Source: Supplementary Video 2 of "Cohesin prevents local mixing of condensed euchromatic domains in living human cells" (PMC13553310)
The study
The authors image and track single nucleosomes in living human cells, and use super-resolution microscopy, to ask how the cohesin complex affects the organization and physical behaviour of chromatin.

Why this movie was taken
It compares cells with and without acute removal of RAD21, a cohesin subunit. The cells are living human HCT116 cells that express histone H2B-HaloTag and RAD21 fused to an auxin-inducible degron and mClover. A small fraction of H2B-Halo is labelled with the dye TMR, so that separate bright dots in the nucleus report single nucleosomes, in both euchromatin and heterochromatin. Left: control, 0.1% DMSO. Right: 1 µM 5Ph-IAA, which triggers RAD21 degradation (ΔRAD21; 1 h is the standard treatment in the paper). Only the TMR signal is shown, in grey, under oblique illumination that excites a thin layer of the nucleus, with continuous laser exposure. Frames are 50 ms apart; the printed clock runs from 0.00 to 4.95 s. Scale bars 5 µm.

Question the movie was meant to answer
How do single nucleosomes move in a living nucleus, and does their motion differ between control and RAD21-depleted cells?

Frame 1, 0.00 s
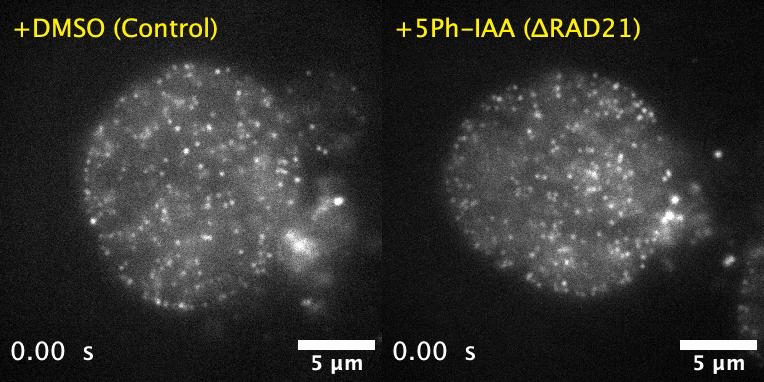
Each nucleus holds DNA wrapped around histone octamers, and the resulting nucleosome chain folds into irregular domains of looser euchromatin and denser heterochromatin. Thermal agitation continually jostles each nucleosome, but its neighbours on the same fibre, contacts with nearby chromatin and tethers such as the nuclear lamina limit how far it can wander. Cohesin is a ring-shaped complex closed by RAD21. In other work it extrudes chromatin loops and, after replication, holds sister chromatids together, so it could add further constraint. Degrading RAD21 opens the ring and asks how much of the local restraint depends on cohesin.

Both cells appear to be in interphase: H2B-Halo-TMR fills a rounded nucleus about 14–16 µm across, with no condensed chromosomes. The sparse dots, mostly separate, are probably single labelled nucleosomes, spread through the interior and along the nuclear edge; the haze between them probably comes from out-of-focus H2B. The larger bright bodies beside the nuclei are unlikely to be single nucleosomes, and may be dye or tagged protein gathered in cytoplasmic compartments.

RAD21-depleted chromatin keeps the same broad layout as the control. RAD21 itself is not shown, so its loss is inferred from the treatment, and one still frame cannot reveal mobility.

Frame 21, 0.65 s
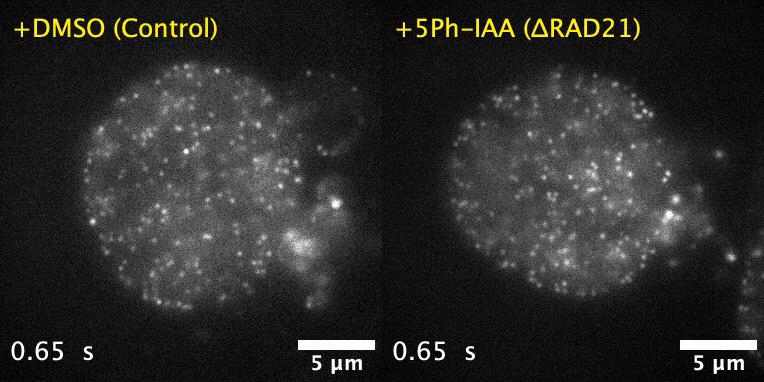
Nucleosomes in both cells jiggle around local positions, as expected for links in a constrained polymer. Over 0.65 s, most H2B-Halo-TMR dots that can be followed stay within roughly 0.1–0.2 µm of where they began, and their neighbourhood patterns persist, including the row along the control nuclear edge. A freely diffusing protein would cross micrometres in this time, so these histones are almost certainly incorporated into chromatin. Both nuclear outlines hold still, so whole-nucleus drift contributes little.

Some dots lose light in abrupt steps while neighbours persist. A dot just inside the RAD21-depleted nuclear edge goes dark within one 50 ms frame, between 0.55 and 0.60 s, and does not return, which fits one-step bleaching of a single TMR molecule and supports the single-nucleosome reading. At the same moment a brighter control dot falls only to about half and stays in place at that level, so it probably held two dyes or two unresolved nucleosomes: not every dot is one emitter.

Bright bodies outside the control nucleus shift and change shape more than the chromatin does, consistent with mobile cytoplasmic compartments.

RAD21-depleted nucleosomes also remain confined, so cohesin cannot be their only restraint. Any smaller difference in mobility needs tracking of many dots.

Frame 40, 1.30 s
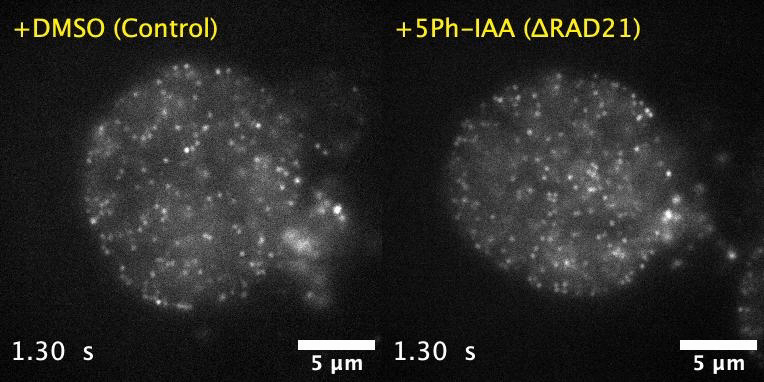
Nucleosomes in both cells keep fluctuating without travelling. A bright H2B-Halo-TMR dot inside the control nucleus ends within about 0.1 µm of its position at 0.65 s, still beside the same short row of neighbours. Dots along the RAD21-depleted nuclear edge hold their places just as well. Doubling the observation time has not visibly carried the dots farther, as expected when chain connectivity and crowded chromatin pull each nucleosome back.

A bright body outside the control nucleus moves roughly 0.4 µm while nearby chromatin stays put, so the restraint belongs to chromatin rather than to the whole cell. Thermal motion or cytoskeletal transport could move it.

Fewer nucleosomes are now visible in both nuclei, and the haze has dimmed, most simply through continued TMR bleaching rather than histone loss.

In earlier single-nucleosome work in human cells, RAD21 knockdown significantly raised chromatin motion [PMC7898662]. Such a difference is not evident by eye here, and neither cell shows collapse or large-scale chromatin flow.

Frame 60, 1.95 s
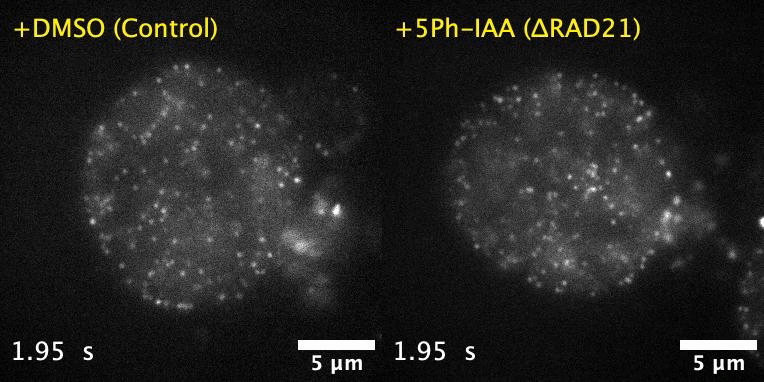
Nucleosomes in both cells remain tethered as they fluctuate, and chromatin neighbourhoods last even where RAD21 has been targeted for degradation. In the RAD21-depleted nucleus, a central cluster of H2B-Halo-TMR dots roughly 1–2 µm across, recognizable since the first frame, keeps its arrangement through 1.95 s, and a bright dot at the nuclear edge barely moves. The cluster may sit in a denser chromatin region held by nucleosome–nucleosome contacts and chain connectivity, but sparse labelling could also group dots by chance.

The bright control nucleosome followed earlier stays in place and goes out in two steps: it drops to about two-thirds at 1.65 s, holds that level for four frames, and is lost at 1.85 s while nearby dots remain. Two steps point to two TMR molecules bleaching in turn, on both H2B copies of one nucleosome or on two nucleosomes too close to resolve.

Outside the RAD21-depleted nucleus, a very bright body enters view beside the neighbouring cell, probably a mobile cytoplasmic compartment. No difference in nucleosome mobility between the treatments is evident by eye.

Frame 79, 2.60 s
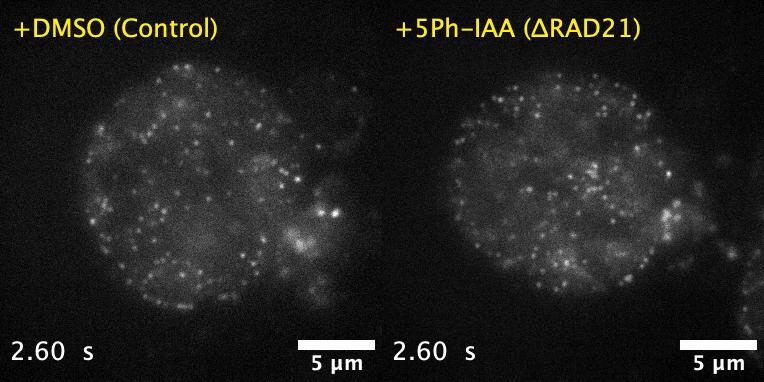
Nucleosomes in both cells stay confined, and small groups keep their spacing even as members go dark. At the control nuclear edge beside the cytoplasmic bodies, the outermost dot of a small group goes dark within one frame, between 2.20 and 2.25 s, while the brighter H2B-Halo-TMR dots of the group stay within about 0.1–0.2 µm of their places. This fits bleaching or loss from the illuminated layer better than local rearrangement of chromatin.

Purified cohesin extrudes loops at roughly 1 kb/s, and modelling of HCT116 cells favours less than 0.5 kb/s [PMC12695666], so over 0.65 s it would reel in only a few nucleosomes' worth of DNA at most. Cohesin's effect at this timescale is therefore more likely to come from holding fibres together than from visibly pulling them. In the RAD21-depleted nucleus, the central cluster and bright edge dot also persist, so other contacts and chain connectivity still restrain them.

Outside the control nucleus, a diffuse body sharpens into a compact spot, probably by moving into focus. The treatments still look alike by eye.

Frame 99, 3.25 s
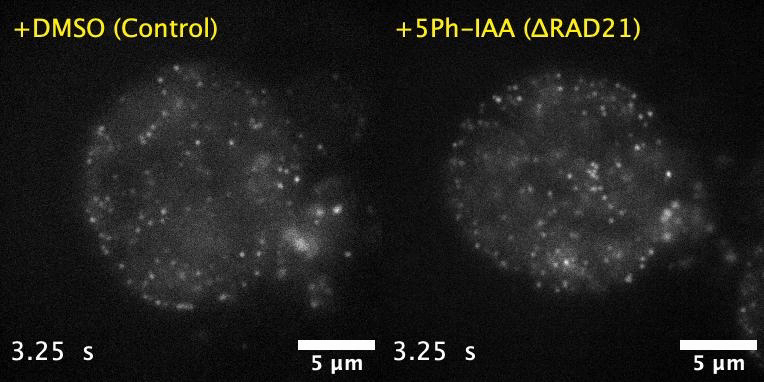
Nucleosomes in both nuclei are still exploring small territories. In a Rouse-like polymer, where each link drags its neighbours, typical displacement grows only as about the fourth root of time, so five times longer than the first interval would carry a nucleosome only about 1.5 times as far. The near-static H2B-Halo-TMR pattern is therefore compatible with constant thermal motion.

In the RAD21-depleted nucleus, the central cluster and the row of dots trailing from it keep their order, and the bright edge dot stays within about 0.1 µm. A dot about 1.5 µm from the cluster brightens gradually, probably by moving into the illuminated layer. Another, on the opposite side, flashes at 3.10–3.15 s and has faded by 3.25 s, too briefly to tell a blinking dye from chromatin grazing the focal layer or H2B that bound only for a moment.

Along the control nuclear edge, one of two dots about 1 µm apart drops to about half between 3.15 and 3.20 s, while its remnant and its partner hold position. That fits bleaching of one of two unresolved dyes. Such losses shorten tracks, so comparing RAD21-depleted with control motion requires averaging many short trajectories. No clear difference shows by eye.

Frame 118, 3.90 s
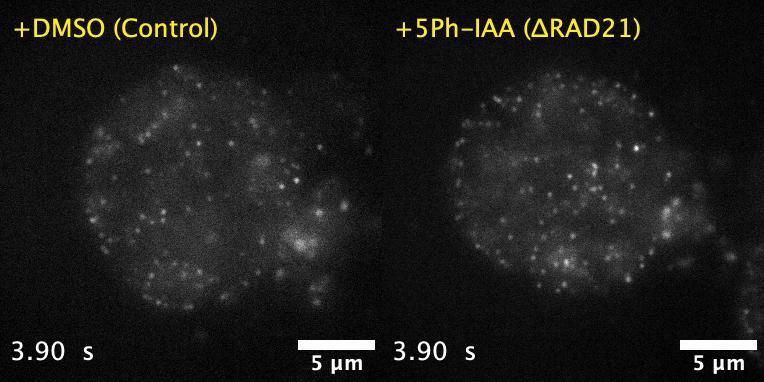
Nucleosomes in both nuclei keep fluctuating within small territories, and the clearest changes are in their light rather than their position. The bright dot at the RAD21-depleted nuclear edge loses about a third of its brightness between 3.60 and 3.70 s, then persists at the lower level in the same place. It probably carried at least two TMR molecules and lost one. Its image is slightly elongated before the step and rounder after it, which favours two nucleosomes too close to resolve over two labelled H2B copies in one.

Nearby, just inside the same edge, a spot with two lobes roughly 0.3 µm apart at 3.55–3.65 s draws together into one compact spot by 3.90 s. Its peak about doubles while its total light changes little, as expected if two labelled nucleosomes fluctuate toward each other until they overlap; chromatin moving into sharper focus could contribute. Neighbouring loci can thus shift against each other by a few tenths of a micrometre without either leaving its territory.

The central cluster thins without dispersing. Control dots also keep their neighbourhoods, while a bright cytoplasmic body beside the control nucleus moves about 0.5 µm and dims. The treatments remain indistinguishable by eye.

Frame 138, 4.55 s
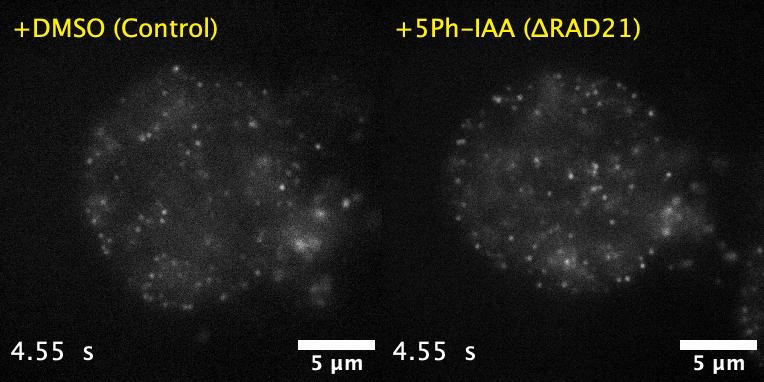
Nucleosomes in both nuclei still fluctuate around fixed neighbourhoods. At the control nuclear edge beside the cytoplasmic bodies, the brighter of two close H2B-Halo-TMR dots stays bright and in place through 4.30 s, then is gone by 4.40 s. Its partner remains within roughly 0.1 µm, so the abrupt loss fits bleaching better than local chromatin rearrangement.

In the RAD21-depleted nucleus, the spot that had just drawn together inside the edge loses about half its light between 4.05 and 4.15 s, and the rest holds until about 4.30 s, then blurs into a faint patch still present at 4.55 s. Rapid loss of half the light suggests that one of two overlapping emitters bleached; the later blurring suggests that the remainder moved out of focus. The labelled chromatin therefore need not have left the site. The central cluster and the dimmed edge dot hold their places.

In other work, cohesin stays on chromatin for minutes to hours [PMC7054000], so these seconds probably sample an established chromatin state rather than its remodelling after RAD21 loss. Any change in mobility would appear as a shift in the size of these small fluctuations, and none is evident by eye.

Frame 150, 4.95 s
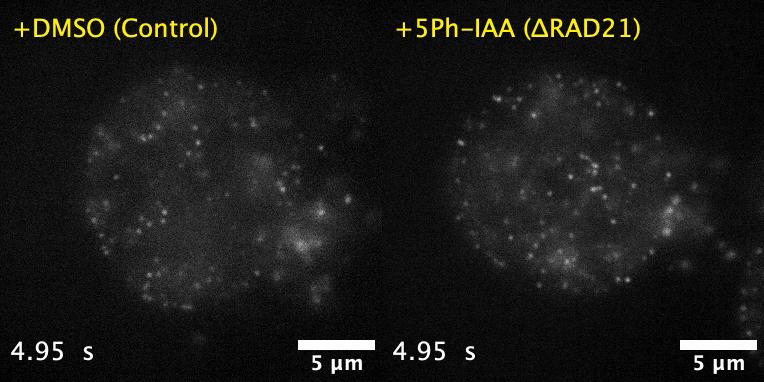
Nucleosomes in both nuclei end the recording as they began it, fluctuating within small territories, while the set of visible ones keeps changing. At the top of the control nuclear edge, a bright H2B-Halo-TMR dot is largely lost between 4.55 and 4.60 s, fitting bleaching or loss from the illuminated layer.

In the RAD21-depleted nucleus, a dot about 4 µm from the central cluster goes dark between 4.60 and 4.70 s. Another brightens about 1 µm from it, peaks at 4.75 s and fades, and a third appears on the cluster's flank at 4.90–4.95 s. One chromatin-bound nucleosome is unlikely to make such jumps, so these are probably different dots blinking or crossing the focal layer; brief binding of free H2B is also possible. The cluster's other members hold their arrangement.

RAD21-targeted chromatin thus remains strongly restrained over 5 s. Pooled over the whole recording, about 260 tracks per nucleus give a mean-square displacement over 0.25 s of 0.0075 µm² in the control and 0.0087 µm² after depletion, with overlapping uncertainty. A rise of about a third would probably have shown, but a smaller loosening remains possible, and one cell per condition cannot separate treatment from cell-to-cell variation.

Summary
Nucleosomes are links in a crowded chromatin polymer: thermal agitation moves them constantly, while chain connectivity, nearby contacts and tethers hold them back. Cohesin could add restraint by looping or bridging fibres. In both interphase nuclei, most H2B-Halo-TMR dots stayed within about 0.2 µm of their places over 0.6 s, and neighbourhoods remained recognizable from 0.00 to 4.95 s. Pooled mean-square displacement grew as about time to the power 0.45 between 0.1 and 0.65 s, close to the 0.5 of a Rouse polymer. In the RAD21-depleted nucleus, a central cluster kept its arrangement from the first frame to the last while losing some members.

Most obvious changes were in light. A RAD21-depleted dot went dark in one frame at 0.60 s, and control dots did so at about 2.25 and 4.35 s, probably by bleaching. Others dropped only partway: control dots at 0.60 and 3.20 s, one in two steps at 1.65 and 1.85 s, and a RAD21-depleted edge dot at 3.65–3.70 s. Some dots therefore hold two or more dyes. Neither nucleus collapsed or showed large-scale chromatin flow, and some cytoplasmic bodies moved more than chromatin did.

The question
The movie answers this partly. It shows how nucleosomes move: they fluctuate locally and do not travel across the nucleus. Neighbourhoods shared between 0.00, 1.30, 2.60, 3.90 and 4.95 s show this in both cells, and the persistent central cluster shows that restraint remains after RAD21 was targeted.

It does not settle whether motion differs. No difference shows by eye. Tracking gives a mean-square displacement over 0.25 s of 0.0075 µm² in the control and 0.0087 µm² after depletion; this 15% rise is within the uncertainty of about 260 tracks per nucleus. Earlier work found that RAD21 knockdown raises chromatin motion [PMC7898662], and these two cells neither confirm nor exclude a small increase. With one cell per condition and RAD21 loss not shown, this is not evidence of equal mobility.

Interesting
1. Nucleosomes near the nuclear edge moved less than interior ones in the control (0.0057 against 0.0080 µm² over 0.25 s), as known from other work [PMC5597300], but not in the RAD21-depleted cell (0.0094 against 0.0072 µm²). Cohesin loss might loosen peripheral chromatin. Confidence is low: the comparison was chosen after looking, one sector of the edge contributes most, and it is one cell each. Edge and interior tracking in many cells, with a lamina marker, would test it.

2. A spot just inside the RAD21-depleted nuclear edge had two lobes about 0.3 µm apart at 3.55–3.65 s, became one compact spot by 3.90 s and lost about half its light by 4.15 s. Two nucleosomes may have converged before one dye bleached. Confidence is moderate, since refocusing could contribute. Two-colour tracking of neighbouring nucleosomes in both conditions would show whether cohesin limits such encounters.

3. The central cluster in the RAD21-depleted nucleus persists for the whole recording. It could be a compact domain held by nucleosome–nucleosome contacts. Confidence is low, because sparse labelling can group dots by chance. Super-resolution density maps and treatment that decondenses chromatin would test this.

4. Bright bodies outside both nuclei carry TMR signal, and those beside the control nucleus move and change shape. They could be lysosomes holding dye or degraded H2B-Halo. That they are extranuclear is fairly certain; their identity is not. A lysosome marker, and dye-treated cells lacking HaloTag, would test this.

